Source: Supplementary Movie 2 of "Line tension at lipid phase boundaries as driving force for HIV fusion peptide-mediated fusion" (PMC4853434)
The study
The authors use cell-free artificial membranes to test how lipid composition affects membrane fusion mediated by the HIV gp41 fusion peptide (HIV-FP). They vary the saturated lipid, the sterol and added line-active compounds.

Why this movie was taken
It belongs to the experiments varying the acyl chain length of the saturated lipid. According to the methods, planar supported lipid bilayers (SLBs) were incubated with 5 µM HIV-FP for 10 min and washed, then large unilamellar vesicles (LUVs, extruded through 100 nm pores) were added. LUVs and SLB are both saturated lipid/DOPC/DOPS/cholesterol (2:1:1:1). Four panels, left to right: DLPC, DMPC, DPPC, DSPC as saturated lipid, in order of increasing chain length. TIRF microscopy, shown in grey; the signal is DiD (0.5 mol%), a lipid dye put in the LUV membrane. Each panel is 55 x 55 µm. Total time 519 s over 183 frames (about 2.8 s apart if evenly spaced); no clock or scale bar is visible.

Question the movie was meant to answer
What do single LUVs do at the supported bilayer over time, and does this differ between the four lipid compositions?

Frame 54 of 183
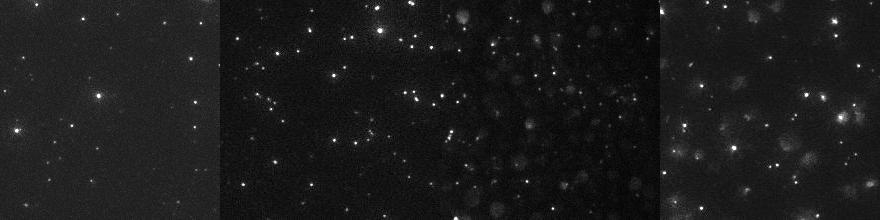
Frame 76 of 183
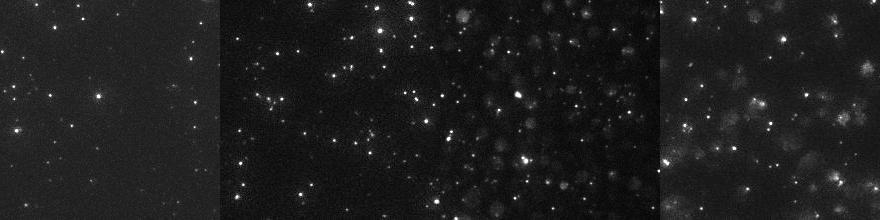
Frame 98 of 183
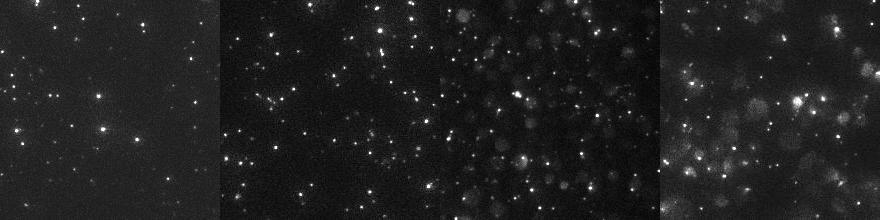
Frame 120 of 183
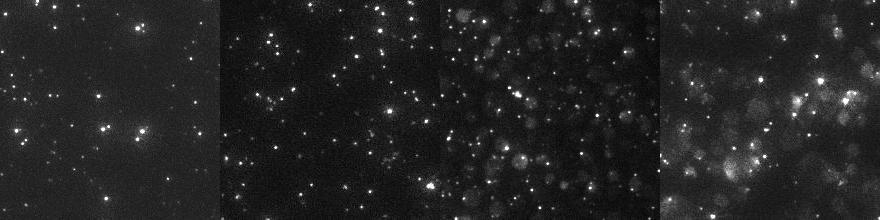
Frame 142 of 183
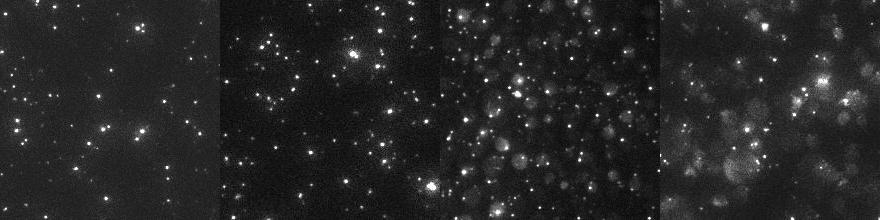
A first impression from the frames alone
Dye leaves many partly merged LUVs on one side, so the bright core sits at the patch edge, not its centre. Seen: in several DSPC deposits the remaining core lies at one margin of its patch. At frame 54 the right-hand patch extends away from a core on its near side; at frames 68-73 the patch lies below its core; at frames 164-172 a blocky patch extends to one side of a core at its corner. Established: lateral diffusion from a point in a uniform fluid membrane should give a centred, symmetric halo. Inference: one-sided release is what an LUV docked on a domain edge, or a membrane obstacle, would produce if DiD can enter only one side. It would give evidence on edge fusion without a domain label. A cluster in which only the outer vesicles merge could look the same.

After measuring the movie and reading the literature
Vesicle dye fills ordered domains, not lopsided halos
When dyed vesicles merge with a patchy artificial membrane, the dye starts off-centre but over about one to two minutes spreads across the round ordered patch and mostly stays inside it, so an off-centre bright vesicle needs no special explanation.

What cannot be tested comes first: the movie has no domain label, so which phase each patch belongs to is inferred, and whether cores sit on labelled edges stays open.

The first reader saw bright vesicle cores at the margin of dye patches and read this as one-sided release at domain edges. Of the three named deposits, one is partly a misreading. The patch beside the right-hand core at frame 49 came from a vesicle present by frame 18; the core arrives at frame 48 and makes its own, nearly centred patch. The other two do start off-centre, by 0.36 to 0.53 of the patch radius. None stays so: all three offsets fall to a tenth of the radius or less. The bright spots at the rim of the large left patch at frames 164-172 are later vesicles.

I then scored isolated events by a fixed rule. Twelve had a core that decayed. In 9 of 9 that could be scored the far half of the patch caught up with the near half, reaching 0.6 of it in 7. Of 9 lying towards an edge, 7 were at least twice as bright inside as outside. Discs of the same size drawn around vesicles in the single-phase panels passed the confinement test in 1 of 99 cases and the filling test in 0 of 27. 

The simplest account is that each patch is a whole ordered domain that fills with dye and mostly keeps it. The labelled Fig. 5c of the paper shows dye in exactly those dark discs, and its text says bright round domains appear at boundaries and within ordered domains. A centred halo in a uniform membrane is therefore the wrong expectation.

Several measurements limit this. Two of nine edge-side events failed each test. Among vesicles whose core stayed bright, 4 of 11 filled but 5 of 9 still looked confined. The discs were chosen by their dye. The two decay times imply diffusion rates differing threefold.

So the reader's one-sided entry holds for 7 of 9 edge-side fusing events, its cause untested. The wider inference, that off-centre cores are evidence for edge fusion, is not supported here: 37 of 78 DPPC and 22 of 59 DSPC landings lie in the rim band, no more than random placement gives. That test is weak in DPPC and does not overturn the paper's labelled count.

The paper follows brightness in a central pixel and a 5x5-pixel box, not shape. What is left is the slow, initially off-centre filling, expected from diffusion in a closed domain. I score it low.

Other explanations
(a) Off-centre cores reveal preferential docking on domain edges. Against: rim share 37 of 78 and 22 of 59, not above random; DPPC is even below it (p=0.028). This is a weak test: a synthetic 65% edge mixture gives 0.71 vs 0.60 random in DPPC and 0.68 vs 0.47-0.48 in DSPC, and with R reduced by 1 px DPPC is 0.64 vs 0.66. It does not overturn the paper's labelled result. About 15% that the core positions in this movie show it.
(b) One-sided entry at a rim: dye goes only to the Lo side. Compatible with the main explanation and supported in 7 of 9 edge-side decaying events; the cause (DiD preference, Lo-Lo matching of vesicle and bilayer, or hindered crossing) is untested. About 70% for those events.
(c) Neighbouring or clustered LUVs: seen in 1 of 3 named deposits (right-hand), and contributes to the other two, where more than one bright spot lies in the disc. How common across the field was not counted.
(d) Optical tail or saturation: core pixels do saturate. Ring signal around spots is 2.6 (DLPC) and 1.2 (DMPC) counts against 4.8 and 15.8 in DPPC and DSPC; ring asymmetry 1.5, 1.8, 3.8, 9.7. About 5% as main cause; likely contributes around LUVs that do not fuse.
(e) Drift: excluded at the level of the effect.

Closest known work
Nearest opened: PMC4853434 (source). Same: DiD filling Lo domains after fusion, LUVs at boundaries. Left over: the off-centre start and roughly 40-60 s relaxation in two named deposits, plus 9 of 9 scored isolated events filling; an expected result of diffusion in a closed domain. 
PMC5983600 (opened): theory that raft boundaries attract fusion peptides and lower the barrier; no dye spreading. 
Recalled ids PMC4433777 (probably the source's ref. 22) and PMC5489272 were tried and are not in the open collection: leads only, and either could already show this. Eight searches gave nothing closer by title and opening.

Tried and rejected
Two automatic circle finders were dropped: hundreds of small false circles and 51 'domains' in single-phase DLPC. Hand-seeded discs refined on the edge were used, keeping R >=4.5 px and edge score >=2.5. 
Raw landings inside discs are about 3 times random per area, but I do not use this: discs were chosen by the dye left there. Landings from the DLPC and DMPC panels laid on the DPPC discs gave 7 and 18 interior, 15 and 33 rim (0.68 and 0.65 rim share; random 0.60), so the disc map itself does not create the low DPPC rim share. 
Exponential decay of offset gives 64 s (R 1.75 um) and 43 s (R 2.6 um), an apparent D of 0.014 and 0.047 um2/s: two domains, disagreeing threefold, with slow release and a second landing mixed in; not a diffusion measurement. 
Strong fusing landings alone: rim share 0.42 of 19 and 0.43 of 37, also no excess.

